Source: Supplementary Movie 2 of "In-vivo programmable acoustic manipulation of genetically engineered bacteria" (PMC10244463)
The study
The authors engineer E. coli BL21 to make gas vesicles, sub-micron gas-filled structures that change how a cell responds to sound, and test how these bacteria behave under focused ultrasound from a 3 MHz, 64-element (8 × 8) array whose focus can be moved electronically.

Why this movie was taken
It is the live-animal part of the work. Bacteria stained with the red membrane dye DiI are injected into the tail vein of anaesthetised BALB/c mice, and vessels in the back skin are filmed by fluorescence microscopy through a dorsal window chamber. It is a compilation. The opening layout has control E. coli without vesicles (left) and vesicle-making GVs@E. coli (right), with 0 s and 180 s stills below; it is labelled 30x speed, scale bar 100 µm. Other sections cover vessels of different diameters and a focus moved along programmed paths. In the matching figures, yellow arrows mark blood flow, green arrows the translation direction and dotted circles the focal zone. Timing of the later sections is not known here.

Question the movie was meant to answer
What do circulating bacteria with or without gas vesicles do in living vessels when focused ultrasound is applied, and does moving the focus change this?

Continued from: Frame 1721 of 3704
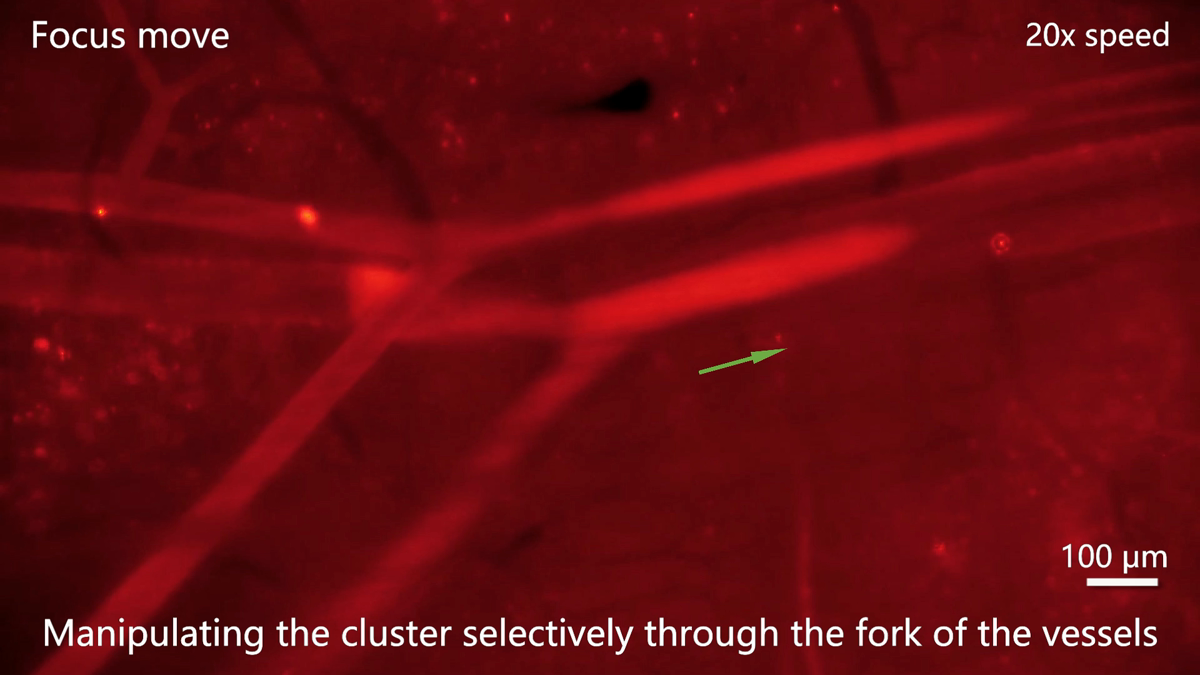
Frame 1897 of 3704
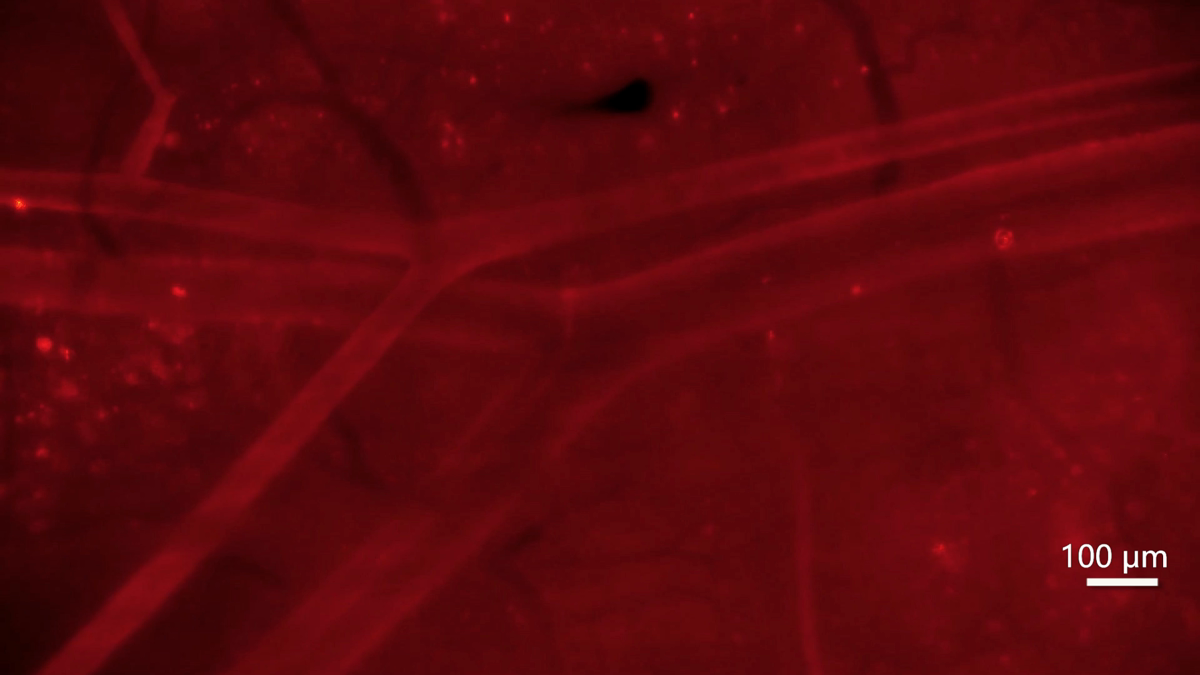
The moving focus compacts the trunk bacteria against the fork and gathers separate masses in the straight branches; switching it off releases them and reveals the flow. As the focus reverses leftward, the trunk cluster's far end retracts while its fork end barely advances. It shortens from about 0.6 to 0.3 mm and grows brighter, so its cells are probably packing together rather than mostly washing away. In the wide straight branch a plug fades near the fork, then a cluster appears about 0.3 mm farther along; it may be newly captured from that branch's own blood. In the narrow vessel, the bright segment travels past its fork into the straight-on limb. Neither angled branch gains a dense cluster, so steering is selective but partial.

After "Focus off", the trunk cluster collapses into the fork and streams down the wide angled branch, while the straight-branch cluster drifts to the fork too. A thin curved layer marks where the two streams meet and turn together. Blood therefore enters from both sides and drains through the angled branch, so each mass was held upstream of a confluence, and haze there was probably shed cells. In the narrow vessel, label leaves the fork in opposite directions along the trunk and straight limb, as expected for an arteriole fed by its angled limb. All of it then clears, leaving no obvious plug.

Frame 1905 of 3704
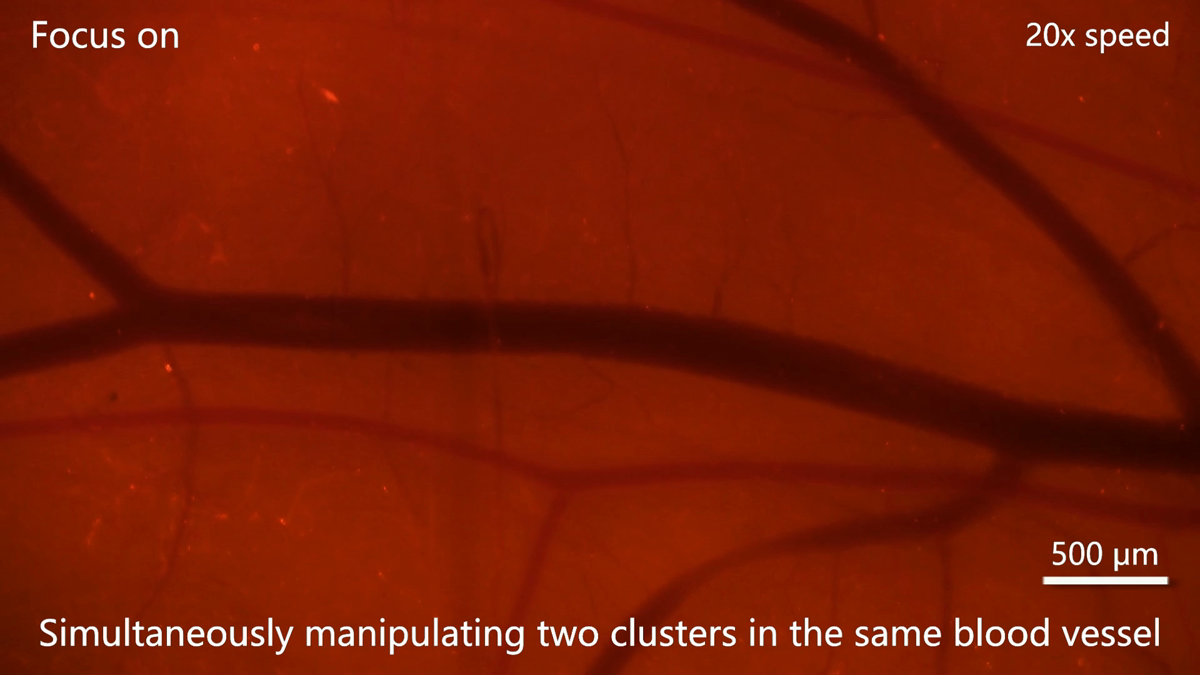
The system is now a wider venous network, about 220 µm across at its trunk, that has not yet gathered any dense bacterial mass, although the focus is labelled on. The lumen is dark with blood along its whole length, so circulating gas-vesicle bacteria are probably still too dilute to resolve and the scattered specks mostly lie outside it. This is a new vessel bed, so it says nothing more about the cells released earlier.

Two branches meet at one end of the trunk, and further side vessels angle in toward the other, as expected for a venule draining that way; a thinner, paler companion is probably the arteriole. Flow itself is unmarked.

The caption announces two clusters in one vessel. If both traps form in series, the upstream one should intercept cells first and could starve the downstream one, unless capture is incomplete or side vessels bring fresh bacteria. The 3.5 mm between confluences leaves ample room for two separate clusters of about 0.5 mm.

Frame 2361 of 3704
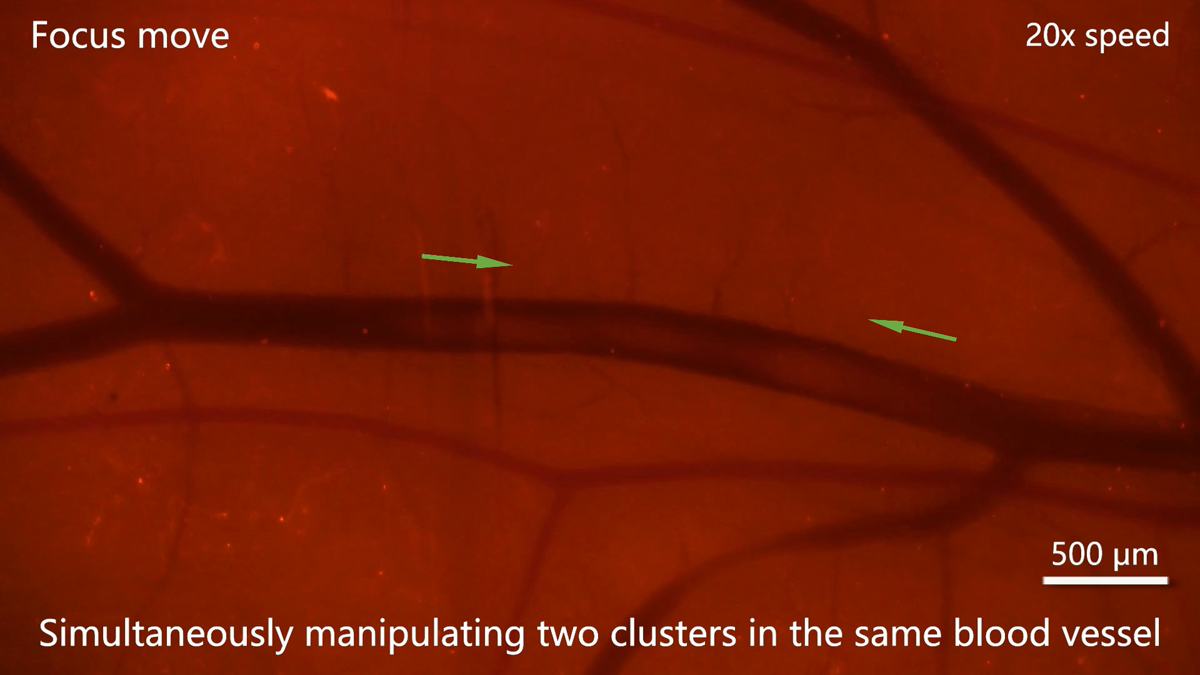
Two masses of gas-vesicle bacteria now gather in the same vein and are towed toward each other, apart, then together again. Common drift cannot move both in opposite directions, so at least one travels against the blood if flow is one-way.

The cluster nearer the two-branch confluence is denser and roughly 0.75 mm long; the other is much fainter, and a still fainter patch sits between them. If flow runs away from that confluence, the upstream trap intercepts most cells. The fainter mass sits before the large side vessels join, so they could not feed it as I suggested; cells slipping past the first trap probably do. In support, the fainter mass brightens during each inward sweep, just as the denser one pales, and dims again as they part.

Vacated lumen near the confluence refills with dark blood after each inward move, and the cluster reappears there in between with about three-quarters of its earlier signal. Some cells probably repack while others are lost downstream, although fresh capture could contribute.

A fine vessel crossing the vein brightens through the first inward and outward sweeps, then fades partly during the second inward sweep, so any bacteria in it are probably held only transiently.

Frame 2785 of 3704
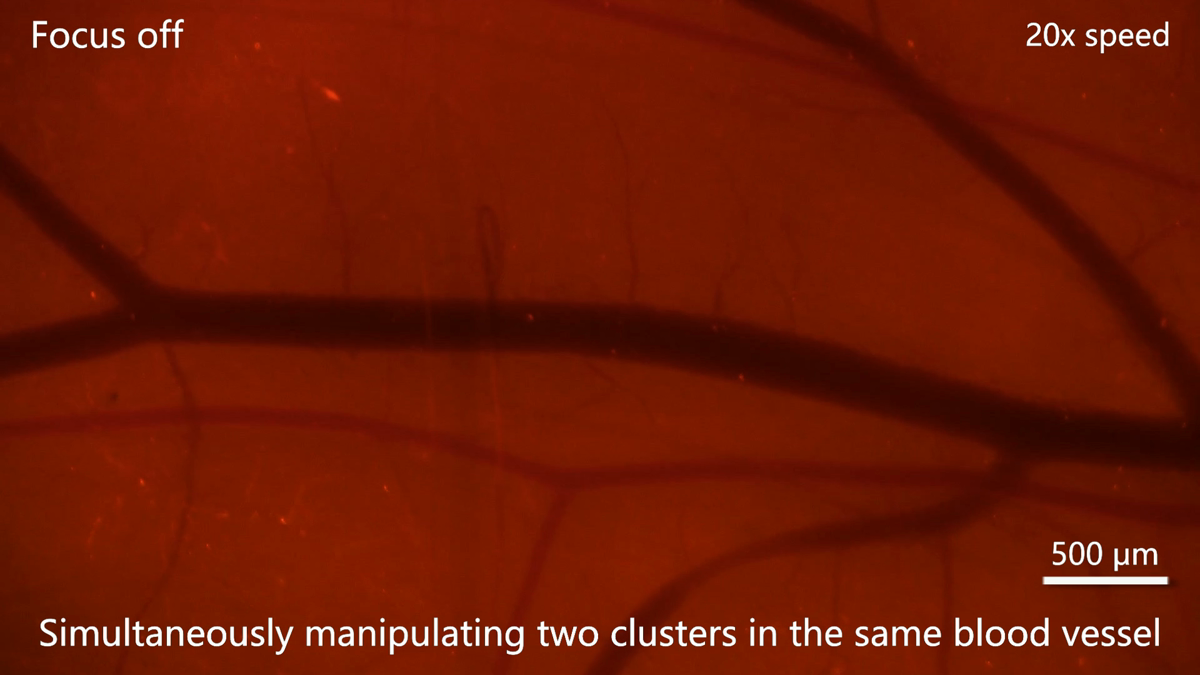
The gas-vesicle bacteria repeatedly disperse and regather as the two foci sweep, recover less each time later on, and are gone once ultrasound is off. Drawn back toward the confluence, the near mass first regains its full strength, with a sharp rounded end; the next return reaches roughly two-thirds of that, and the last only about a third. Tissue brightness falls by only about a tenth, so bleaching cannot explain the loss; a dwindling supply of circulating bacteria or cells shed with each sweep probably does.

If blood runs from the confluence, as the sharp upstream and fading downstream ends suggest, upstream towing packs cells against oncoming flow, while the inward sweep spreads or sheds them. The partner again brightens during each inward sweep and on the last one outshines the paled near mass, as expected if it catches cells shed upstream. Dark margins along both walls suggest blood still slips past.

In one fine crossing vessel, signal alternates between the looped end and the part over the vein as the foci move. Bacteria there are probably held transiently, not lodged.

With the focus off, the vein is uniformly dark, so neither mass left an obvious plug or wall coating; the washout itself is not shown.

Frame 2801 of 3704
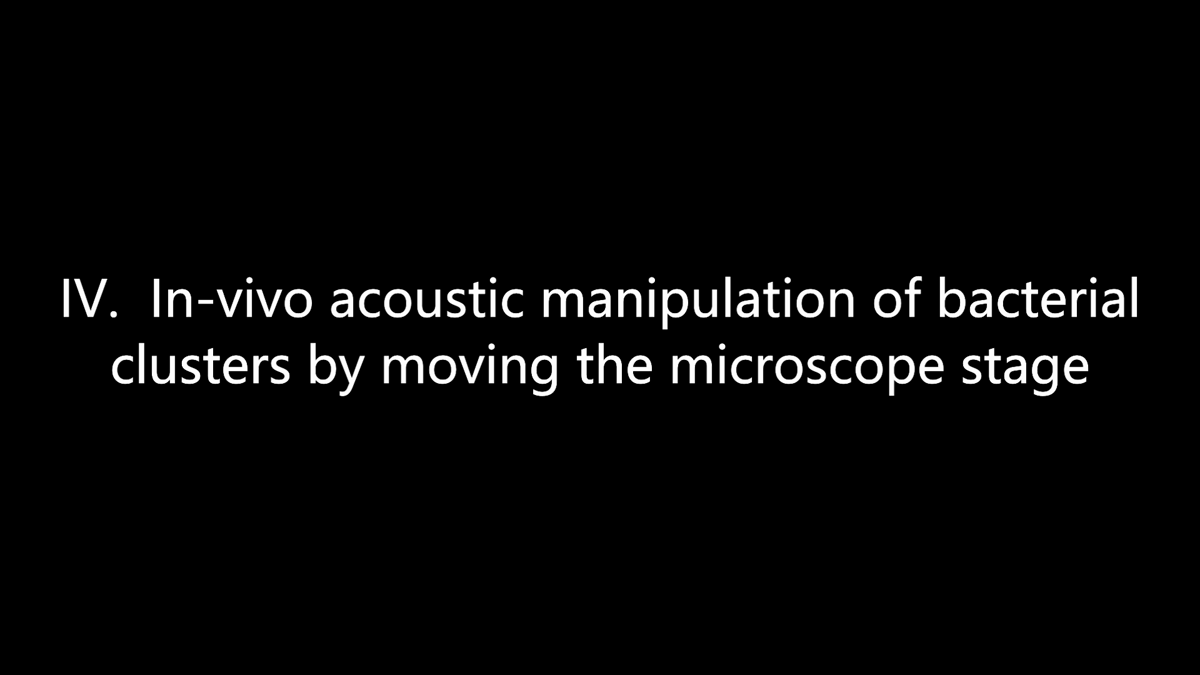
No living tissue is in view: a title card ends the two-cluster section, so nothing more is learned about the released bacteria, such as whether they could be recaptured or had left the circulation nearby.

The next section moves the microscope stage instead of steering the focus electronically. If the mouse rides on the stage while the ultrasound array stays fixed, a held mass of gas-vesicle bacteria should stay nearly still in view while vessel walls and tissue slide past it. For the cells this is the same task as before: acoustic force must outweigh blood drag as they move relative to the wall. A focus that is not steered should also keep a steadier shape and strength, so pale or spread clusters would then point more to flow, shedding or limited bacterial supply than to a weaker steered field. Signal that travels with the tissue would instead suggest stuck cells or stained endothelium.

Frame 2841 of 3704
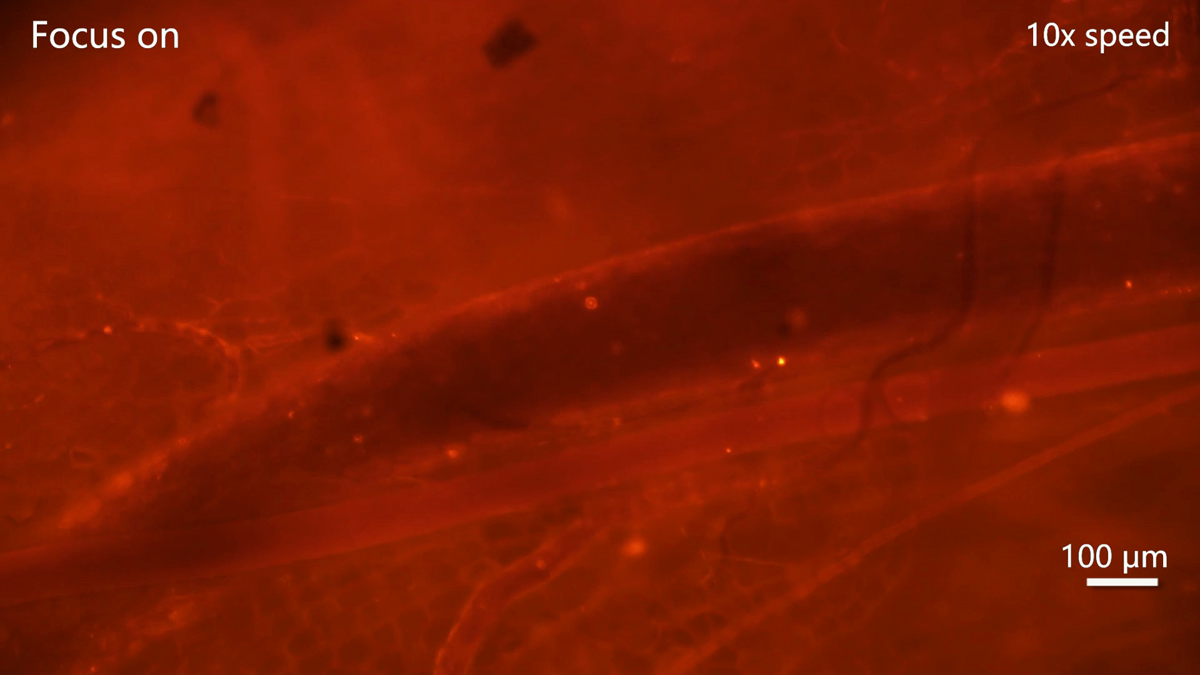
The gas-vesicle bacteria have not yet formed a visible cluster, although the focus is labelled on. Blood, about 190 µm across, keeps the main lumen dark along its whole visible length, so any circulating cells are probably still too dilute to resolve against it. Either ultrasound has only just started or the trap has not yet intercepted enough cells; one frame cannot show whether blood is moving.

The bed resembles the first towing section: a wide, probably venous vessel, a narrower, paler companion that is probably its arteriole, fine dark vessels crossing over, and a honeycomb of fat-like cells alongside. The companion's paleness may simply reflect a thinner blood column absorbing less light. Sparse specks near the walls could be lodged bacteria or dye aggregates, and one ring-shaped spot over the lumen may be a DiI-stained host cell or an out-of-focus particle. The crossing vessels and fat cells provide landmarks for judging whether a later cluster moves relative to the tissue.

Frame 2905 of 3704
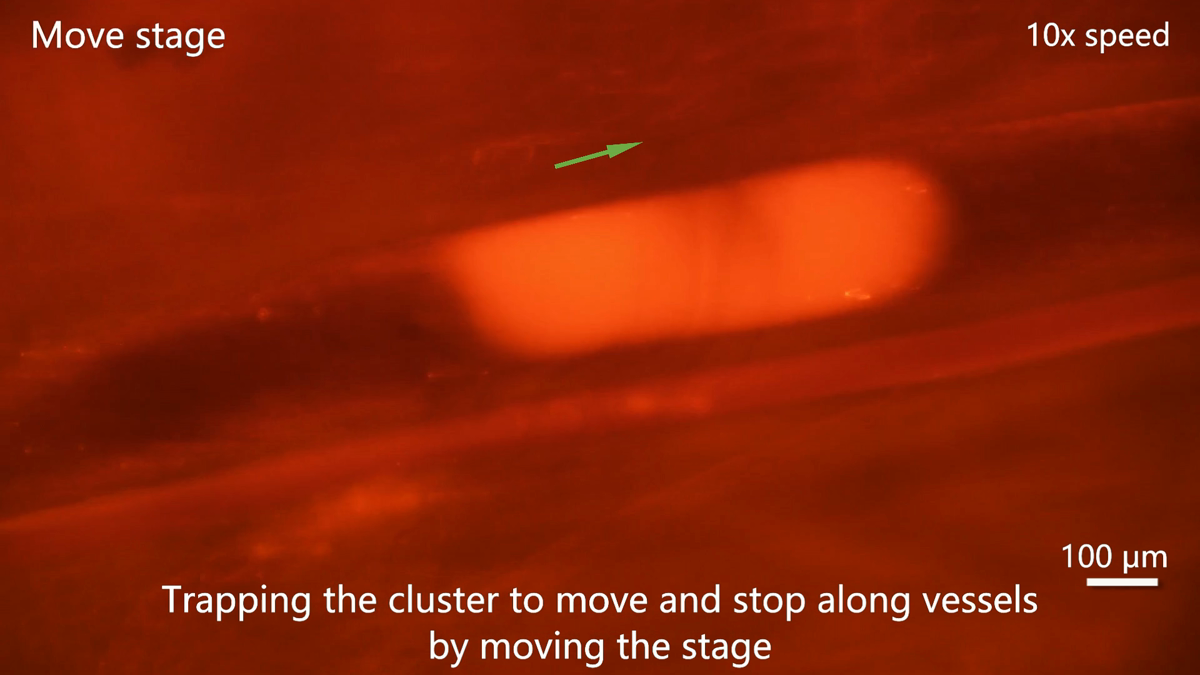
The focus is gathering gas-vesicle bacteria into a dense plug, then keeping them in place while the vessel slides past. Label first appears along one wall, then fills most of the lumen. The plug's blunt end barely shifts while its other end lengthens, from about 0.4 to 0.6 mm. A fine vessel beneath the companion brightens too, probably from bacteria held in the same field.

One bright speck I took for lodged label instead creeps about 0.3 mm along the wall, ahead of the lengthening end. It may be a DiI-bearing leukocyte rolling in a venule; if so, blood runs that way and the plug extends downstream from a fixed upstream edge.

With the stage moving, tissue landmarks shift roughly 0.4 mm while the plug's leading end stays nearly still in view. The bacteria therefore travel relative to the wall, probably downstream. The plug stretches to about 0.7 mm as its trailing end lags or gains new cells. Darker bands across it are probably overlying vessels sliding past.

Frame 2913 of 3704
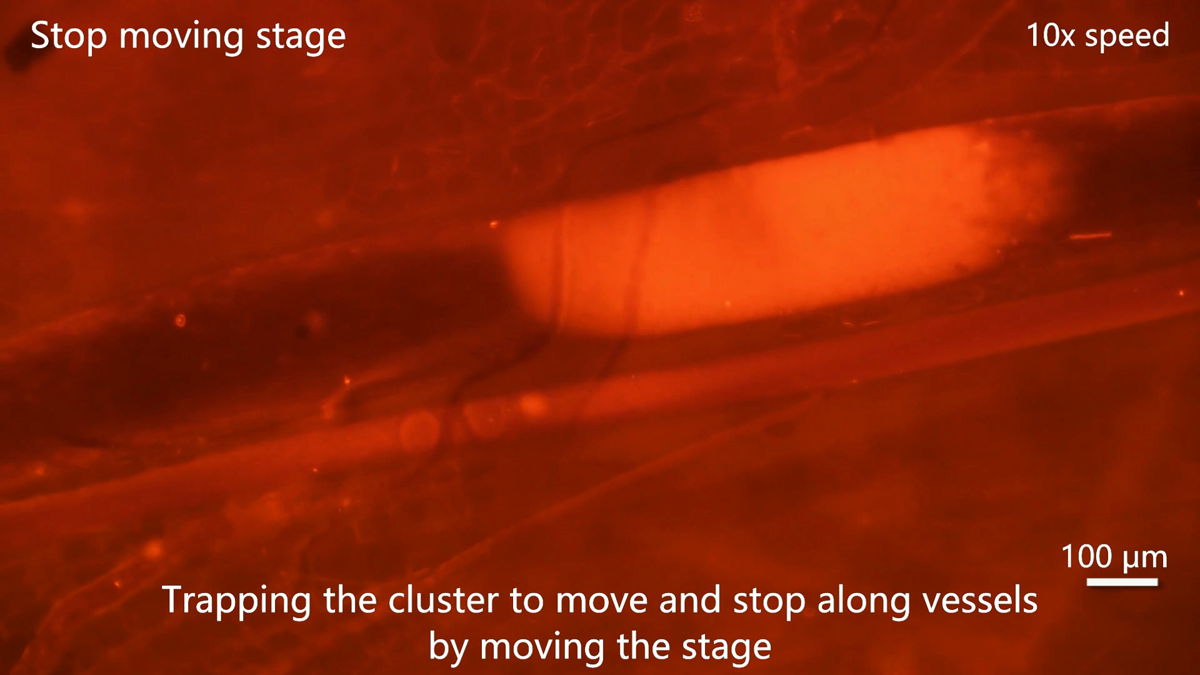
The gas-vesicle bacteria stay trapped as the stage halts: the packed core is still about 0.7 mm long and fills the lumen, so neither the relative motion nor the stop breaks the acoustic hold. Over this short interval the mass shifts only slightly in view, in the arrowed direction, while the tissue apparently slides the opposite way. Fine vessels now cross in front of the trailing part, still dark with blood.

The two ends differ. The trailing end is a clean, rounded edge, whereas the leading end breaks into a grainy fringe about 0.13 mm long, with blood between clumps. Motion blur may have hidden some of this before. The fringe has only just come into view, so whether the core is draining through it cannot be judged yet. By analogy with the earlier release, the ragged side is probably downstream, where weakly held cells are shed, which supports downstream towing; arriving cells would look similar. Label in the fine vessel beneath the companion has faded, consistent with transient holding there.

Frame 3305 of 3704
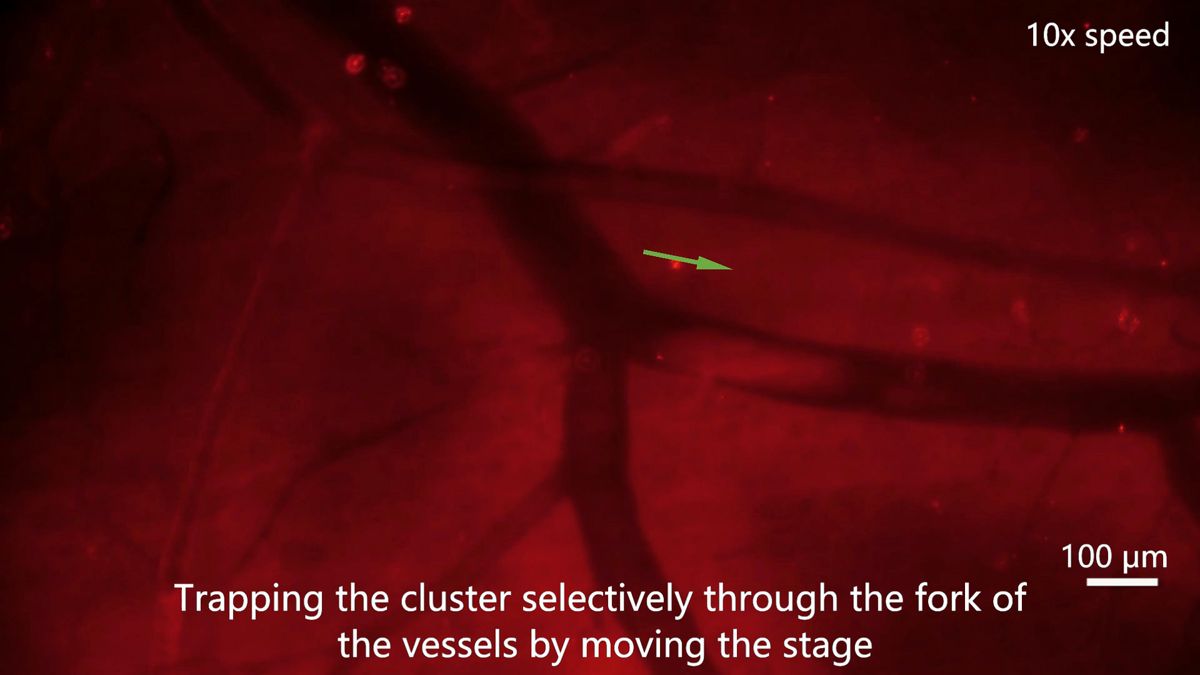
The gas-vesicle bacteria regroup during the stop, are towed back along the vein, then diminish as they enter a narrower stretch. At rest, the grainy fringe fills in and extends; cells may be arriving or leaking downstream. The crossing vessels next pass from one end of the mass to the other while its rounded end hardly shifts in view: the bacteria have moved about 0.6 mm along the wall, upstream if my flow reading holds.

The mass is about 0.7 mm long when this tow ends and grows beyond 0.9 mm during the next stop, perhaps intercepting oncoming cells. Towed on beneath the crossing companion, it shrinks to about 0.5 mm where the vein is roughly 130 µm wide. Less lumen space, shedding or a weaker field could explain this; release is not shown.

A new fork then appears, with its lumens dark when the focus is labelled on. In one branch a pale streak about 0.25 mm long emerges beside the fork and steadily brightens, from well below the surrounding tissue to above it, over roughly 40 s at 10x. Bacteria are therefore probably gathering there as a loose cluster that does not fill the lumen, and a translation arrow along that branch appears only at the end.

